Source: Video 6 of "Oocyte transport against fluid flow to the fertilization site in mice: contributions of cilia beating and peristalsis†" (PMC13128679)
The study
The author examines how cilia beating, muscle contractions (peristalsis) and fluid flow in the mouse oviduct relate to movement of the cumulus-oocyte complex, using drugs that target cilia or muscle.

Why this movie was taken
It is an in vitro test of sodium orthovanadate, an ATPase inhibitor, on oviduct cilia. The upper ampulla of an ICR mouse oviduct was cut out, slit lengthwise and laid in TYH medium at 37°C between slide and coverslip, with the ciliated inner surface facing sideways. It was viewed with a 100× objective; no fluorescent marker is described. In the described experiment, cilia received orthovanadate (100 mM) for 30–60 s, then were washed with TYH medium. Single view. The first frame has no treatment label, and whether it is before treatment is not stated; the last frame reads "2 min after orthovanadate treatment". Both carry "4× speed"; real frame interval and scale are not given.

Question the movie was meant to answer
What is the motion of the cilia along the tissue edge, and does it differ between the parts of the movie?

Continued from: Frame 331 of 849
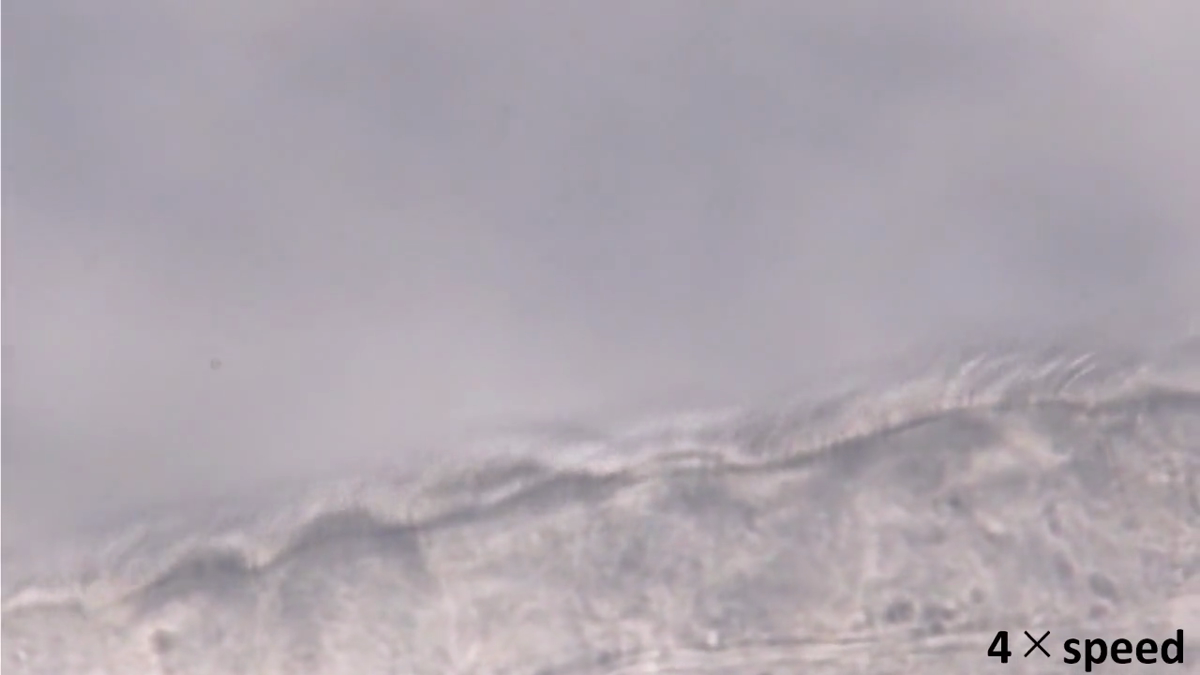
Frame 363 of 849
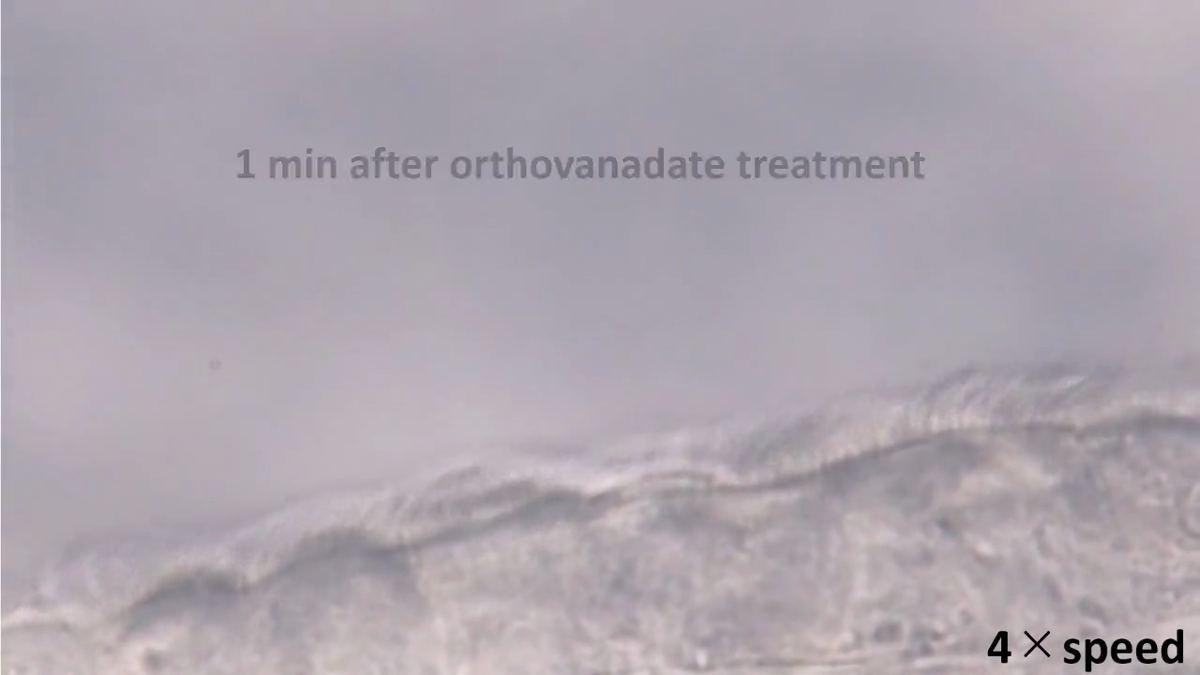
The cilia are still reshaping as the label "1 min after orthovanadate treatment" fades in, so at this time vanadate has not visibly stopped the beat here. Over the slope toward the upper end, the ciliary coat rises from a low sheet into a ragged tuft, gathers into slanting streaks, then smooths into a rounded sheet. The curved shafts at the upper end do not hold either: they blur and regroup, ending as an arched cap with swept-over tips, so they were not locked axonemes.

The same cells drift on without a visible break, so the earlier footage probably covers the first minute of treatment, although the labels do not show when drug arrived or was washed out. If exposure began then, slow vanadate entry could leave enough dynein free to cycle; cellular reduction of vanadate could also weaken inhibition. Partial slowing remains possible. Isolated particles pass through the medium but cannot be linked into a flow path.

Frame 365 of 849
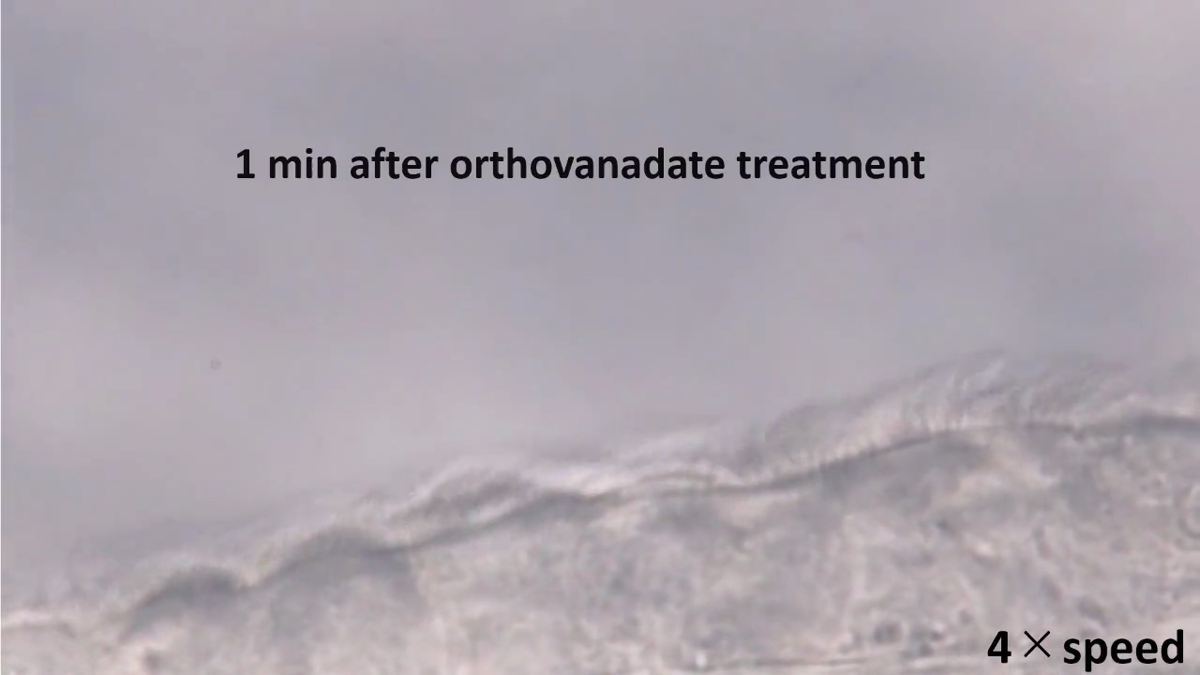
The cilia are still bending with the "1 min after orthovanadate treatment" label now fully shown, so axonemal dynein in many of them is probably still completing its ATP cycle. At the upper end, the arched cap with swept-over tips rises into a taller, peaked sheet. Over the slope below it, the low rounded coat steepens at its lower edge and lifts farther from the cells. Over the middle cells, a narrow tuft broadens into a mound.

The apical border and internal bodies barely move, and the fine striations at the ciliary bases on the slope stay put. Bending is therefore confined to the shafts beyond their anchorage, which drift cannot explain.

The large change between such close samples argues against a general arrest. It does not exclude a lower beat frequency or a subset of stopped axonemes, because vanadate should trap dyneins progressively as it enters. A single faint particle in the medium gives no flow direction.

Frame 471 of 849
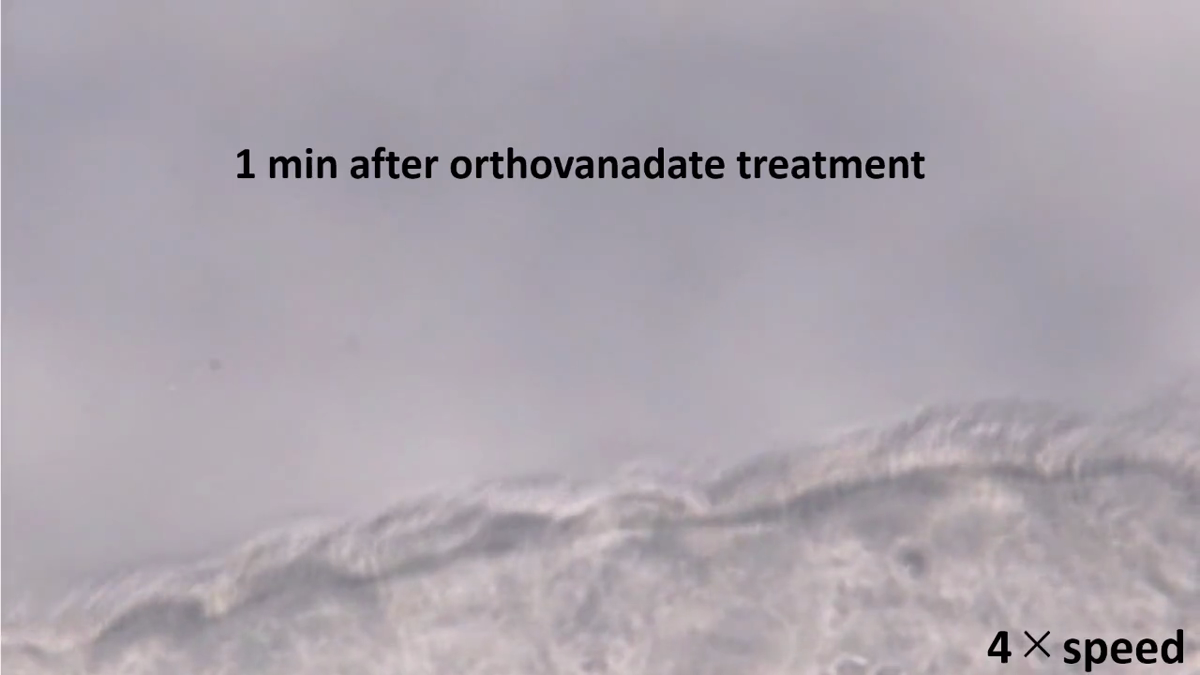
Cilia are still beating along the whole epithelium a minute after treatment, so vanadate has not yet measurably reduced dynein-driven bending here. Over the upper cells, the tall, peaked sheet breaks into ragged, slanting tufts, settles into a lower arch and ends as a row of similarly curved, leaning shafts. The outline there looks steadier, but the shafts within it change about as much between close samples as in the first minute, and one sample does not predict the next. Over the middle and lower cells, tufts keep merging and separating just as strongly.

The better-resolved shafts and more even outline therefore fit sharper focus and aligned stroke phases better than a shrinking beat. Particles in the medium also keep moving toward the upper end and away from the epithelium in even steps, as expected if the cilia are still pumping, though convection could add to this.

Upright striations persist at the shallow notch near the upper end, probably anchored proximal shafts. Apical borders and internal bodies keep drifting together toward the deep side and lower end, with no sign of contraction or cell shedding.

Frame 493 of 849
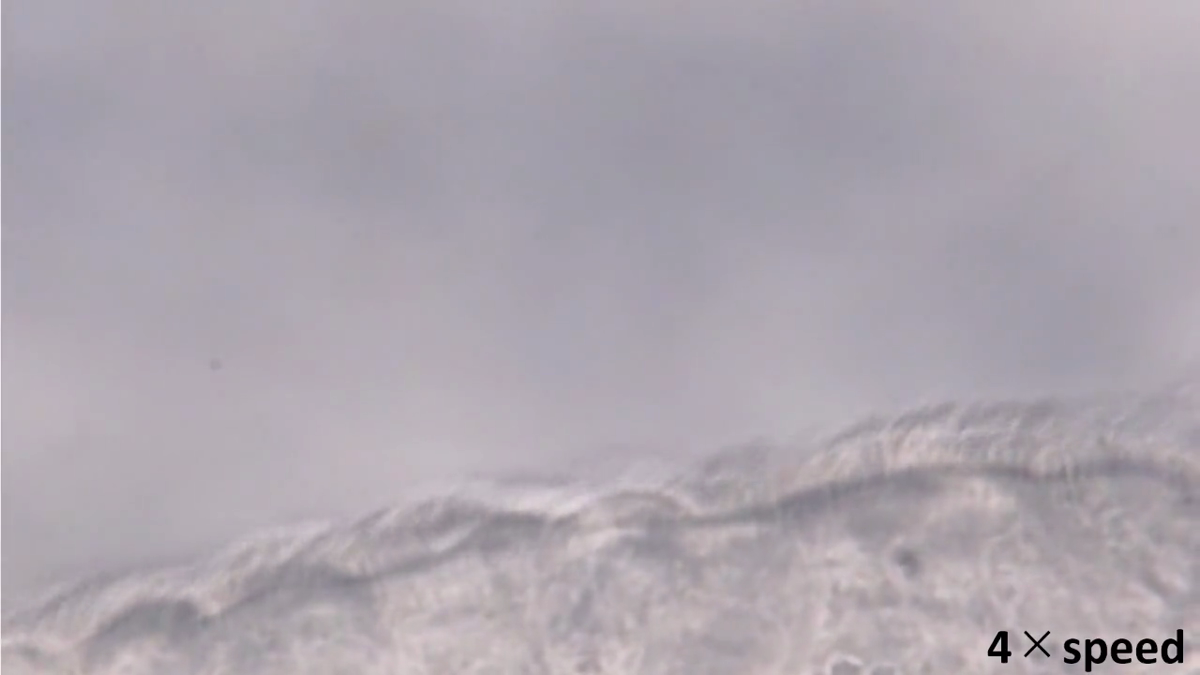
The cilia are still bending and are probably still driving flow about a minute after treatment. A faint bright particle in the medium lies successively farther toward the upper end over several samples, first along a path roughly parallel to the epithelium, then veering away from it. Its steps shrink by about half as it moves farther from the cells, which fits a current that is fastest near the ciliary surface. If it is one particle, this strengthens the earlier evidence for flow in the direction the tufts lean, as expected if enough dynein is still cycling to sustain a shared effective stroke. Convection or flow left over from washing remains possible, and the particle travels well beyond the ciliary tips.

On the slope below the upper end, cilia rise into a rounded tuft, flatten into a slanting sheet, then rise again and end as a separate mound, so they are not locked. At the upper end the shafts keep a similar leaning outline while the streaks within it vary nearly as much as before, so no clear loss of bending is seen there yet. Internal bodies barely shift, so drift does not account for the reshaping.

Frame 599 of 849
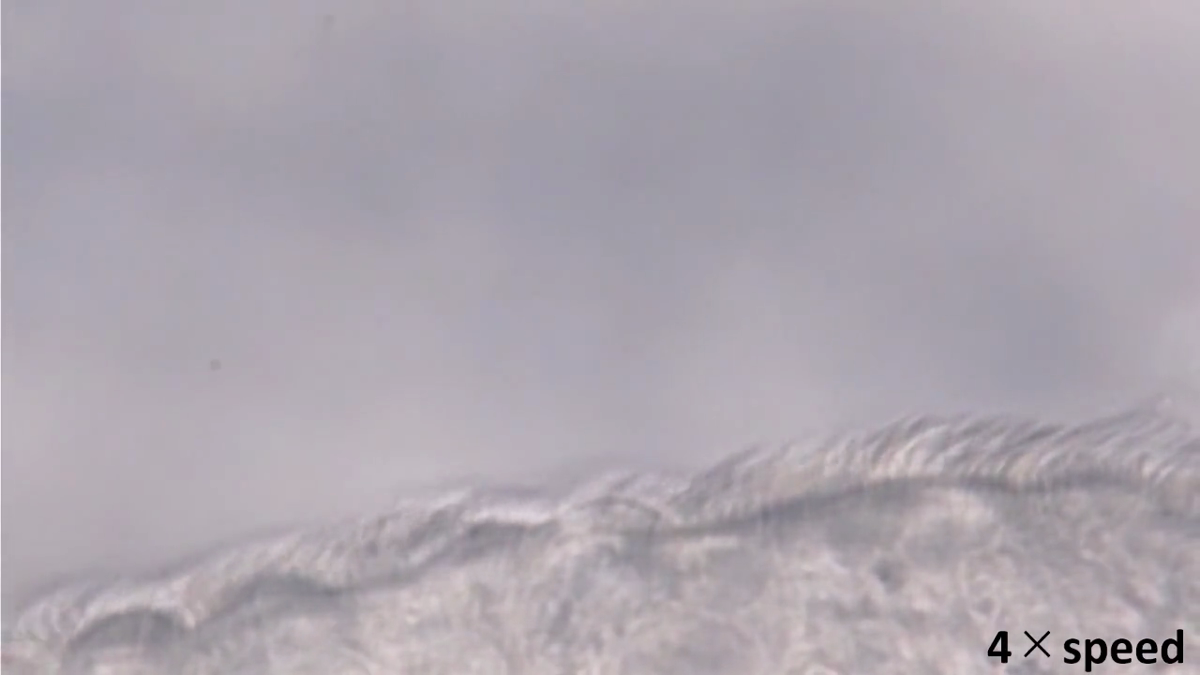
The cilia at the upper end now bend less, the first real decline in this epithelium and the best evidence so far that vanadate is trapping dynein. In the second half of this stretch the change in their shafts from one sample to the next falls to roughly two thirds of what it was, and each posture begins to resemble the one before. Their shafts lean toward that end in every sample, and separate curved shafts become easier to follow and end as an orderly row. If enough dyneins are held in an ADP-vanadate state, doublet sliding should weaken and the axonemes could settle into a shared curve.

The loss is local. The cilia beside the middle notch have begun to quieten slightly, but on the slope between them and the upper end, and over the middle and lower cells, tufts merge, rise and separate as strongly as before. Focus alone would not explain the fall, because sharper shafts should make any motion more conspicuous.

Apical border and internal bodies creep together toward the lower end, more slowly than before, again fitting drift rather than contraction.

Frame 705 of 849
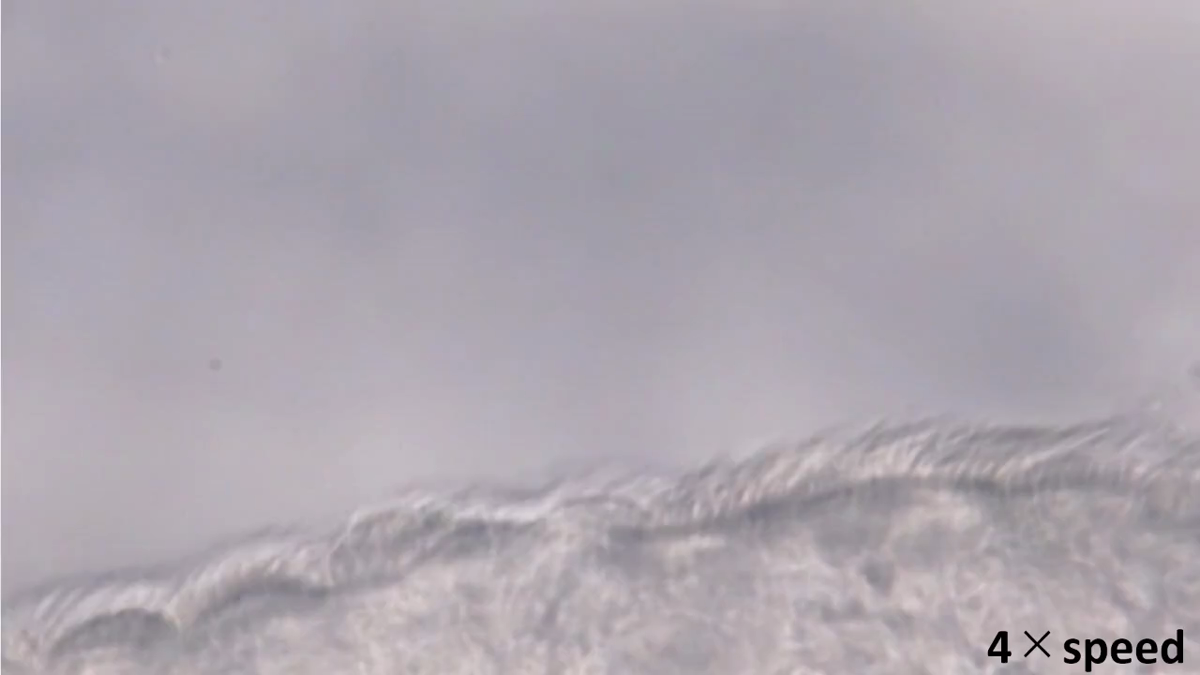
The cilia at the upper end come close to stopping during this stretch, while others along the same epithelium keep beating. By its end the upper shafts change only about a quarter as much between samples as they did at one minute, not far above the unciliated tissue beneath, and they hold a leaning row. The cilia beside the middle notch quieten too, to about half. Dynein in these axonemes is probably largely trapped, although slow rearrangement of the streaks shows that they are not rigidly locked.

The cilia on the slope between those two quiet patches, just below the middle, and over the lowest cells still reshape between almost every pair of close samples, and have only begun to weaken. Below the middle, the coat breaks into oblique streaks and ends as a rounded mound with a steep lower edge, one posture among many in a continuing beat. The quieting is therefore not a simple front moving along the tissue from the upper end, because the notch fades before the slope. Uneven vanadate entry or different sensitivity between cells could produce such patches.

Apical domes and internal bodies shift slightly together toward the lower end, too little to produce the new mound. The epithelium stays continuous.

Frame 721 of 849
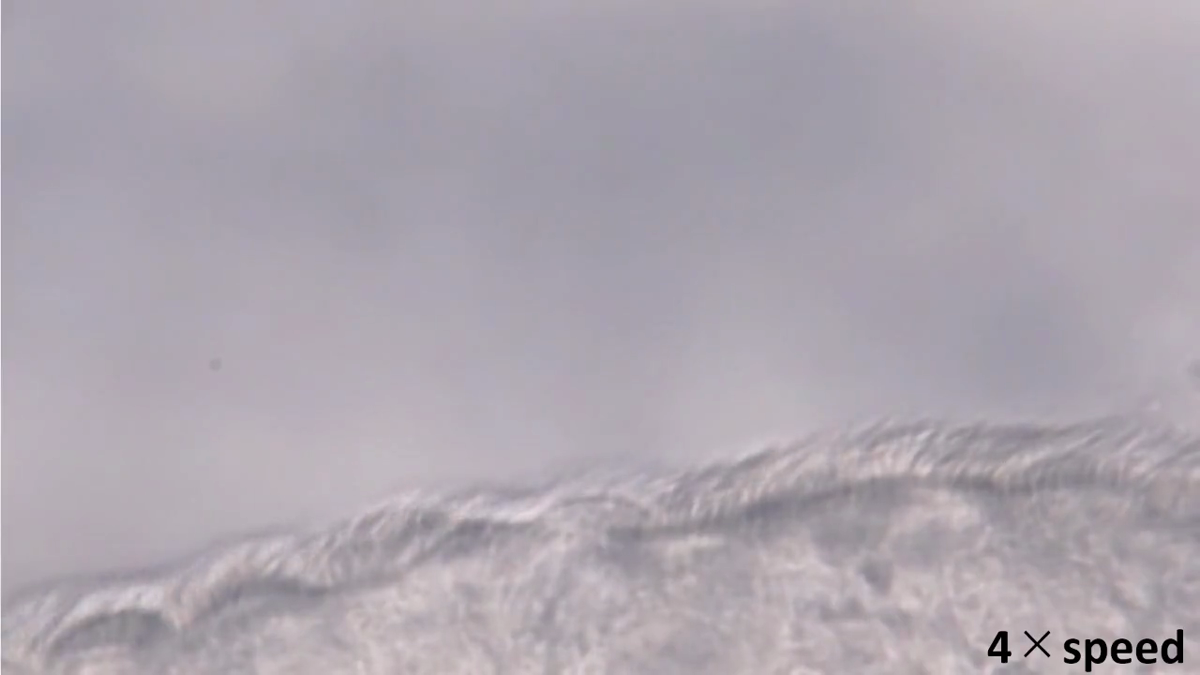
The cilia just below the middle are still beating as the steep-edged mound they had raised breaks into slanting streaks and then a lower, oblique coat. The coat does not rest there: over the following samples its lower edge lifts, flattens and lifts again, and the streaks within it rearrange each time. Dynein in these axonemes is therefore still able to bend them and let them return. The cilia over the lowest cells also keep rearranging, and both groups retain well over half of the activity they had at one minute. A smaller or slower stroke, as expected if vanadate has trapped part of the dynein, fits this better than rare isolated strokes.

On the slope toward the upper end, bending has dropped to about half. At the upper end itself, the leaning row keeps almost the same outline throughout, with only slight changes in its streaks, and the cilia beside the notch are nearly as quiet. The apical borders and internal bodies hardly move, so tissue drift explains neither the mound's collapse nor the remaining motion.

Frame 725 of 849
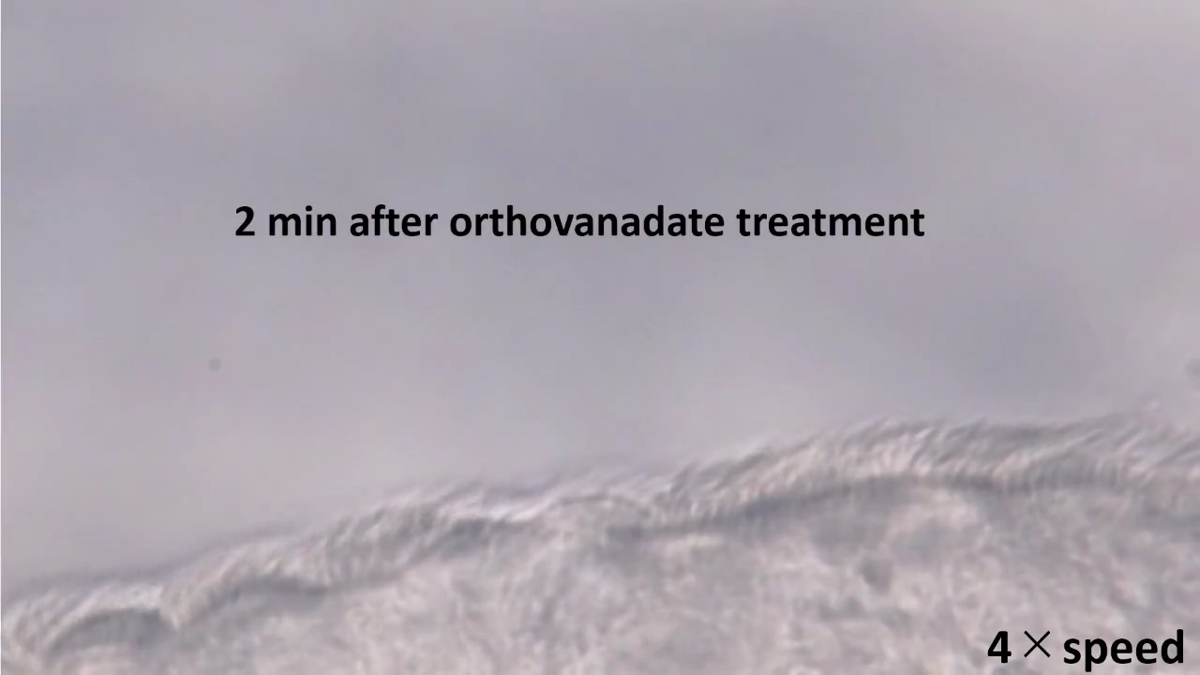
As the "2 min after orthovanadate treatment" label appears, the epithelium is divided: the cilia at the upper end barely bend, while those over the lower cells are still beating, more weakly than at one minute. Leaning shafts at the upper end and the coat beside the middle notch keep almost the same arrangement through the closely spaced samples. On the slope between them the cilia rearrange slightly into a steeper lower edge, with about half their former activity. Below the middle and over the lowest cells, the streaks in the tufts still shift from sample to sample even where the overall outline looks similar.

When the one-minute label appeared, the cilia changed shape strongly across similarly close samples all along the tissue. If recording speed is unchanged, sampling gaps cannot explain the quiet at the upper end, and vanadate has probably trapped most of the dynein there but only part of it in the lower cells.

The epithelium stays continuous and its apical border steady. Vanadate's effects on other ATPases, or gradual decline of the excised tissue, could also slow the cilia.

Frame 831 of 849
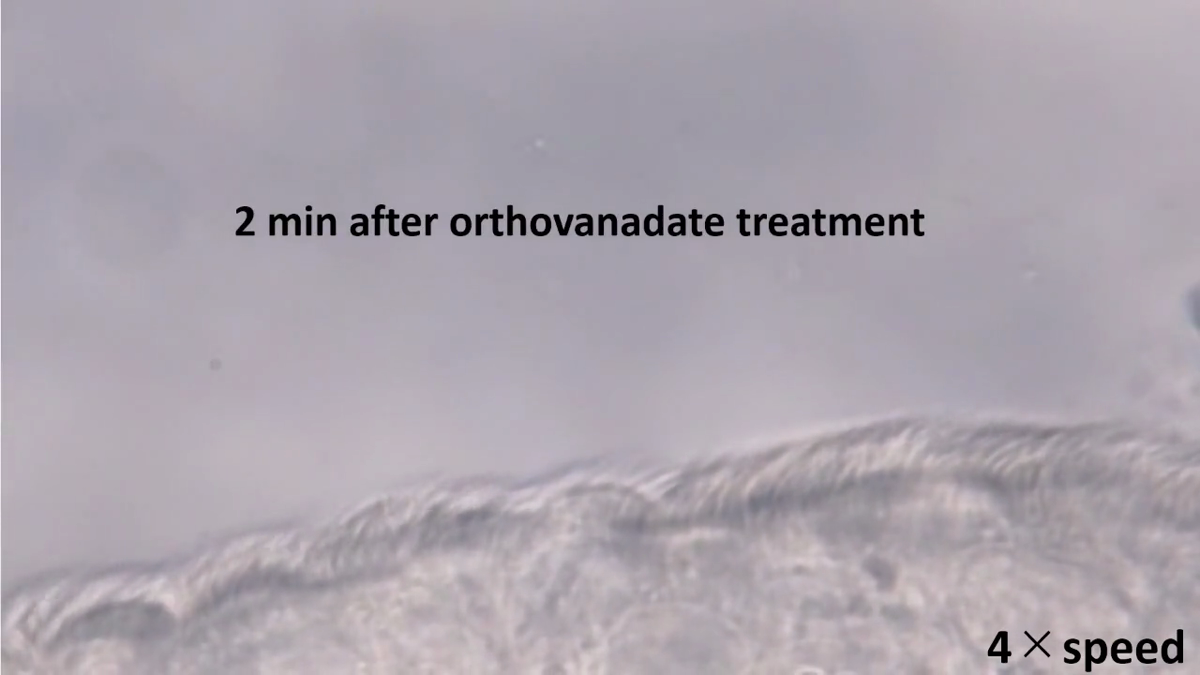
The cilia on the slope now come nearly to rest beside those already quiet at the upper end and the notch, while the cilia below the middle and over the lowest cells keep bending at roughly half to two thirds of their earlier activity. Vanadate has therefore probably trapped most of the dynein in the first group but not in the second. The prolonged hold of the leaning shafts through many samples makes chance sampling of one stroke phase unlikely there. On the upper slope, ragged tips gradually smooth into a swept arch, by weak sliding or passive sag.

A shared lean toward the upper end fits arrest near a common stroke position; in permeabilised mussel gill cilia, vanadate also stops the beat at a preferred position.

The medium now flows the other way. Particles, including a large rounded body, run past the tissue toward its lower end, against the lean of the shafts, where every path followed earlier ran toward the upper end. Loss of ciliary pumping could unmask a return flow, but pressure, convection or settling under the coverslip could drive it, and the speed is too high for the weak cilia to be the likely source. The apical border and internal bodies move back only slightly, and the epithelium stays intact.

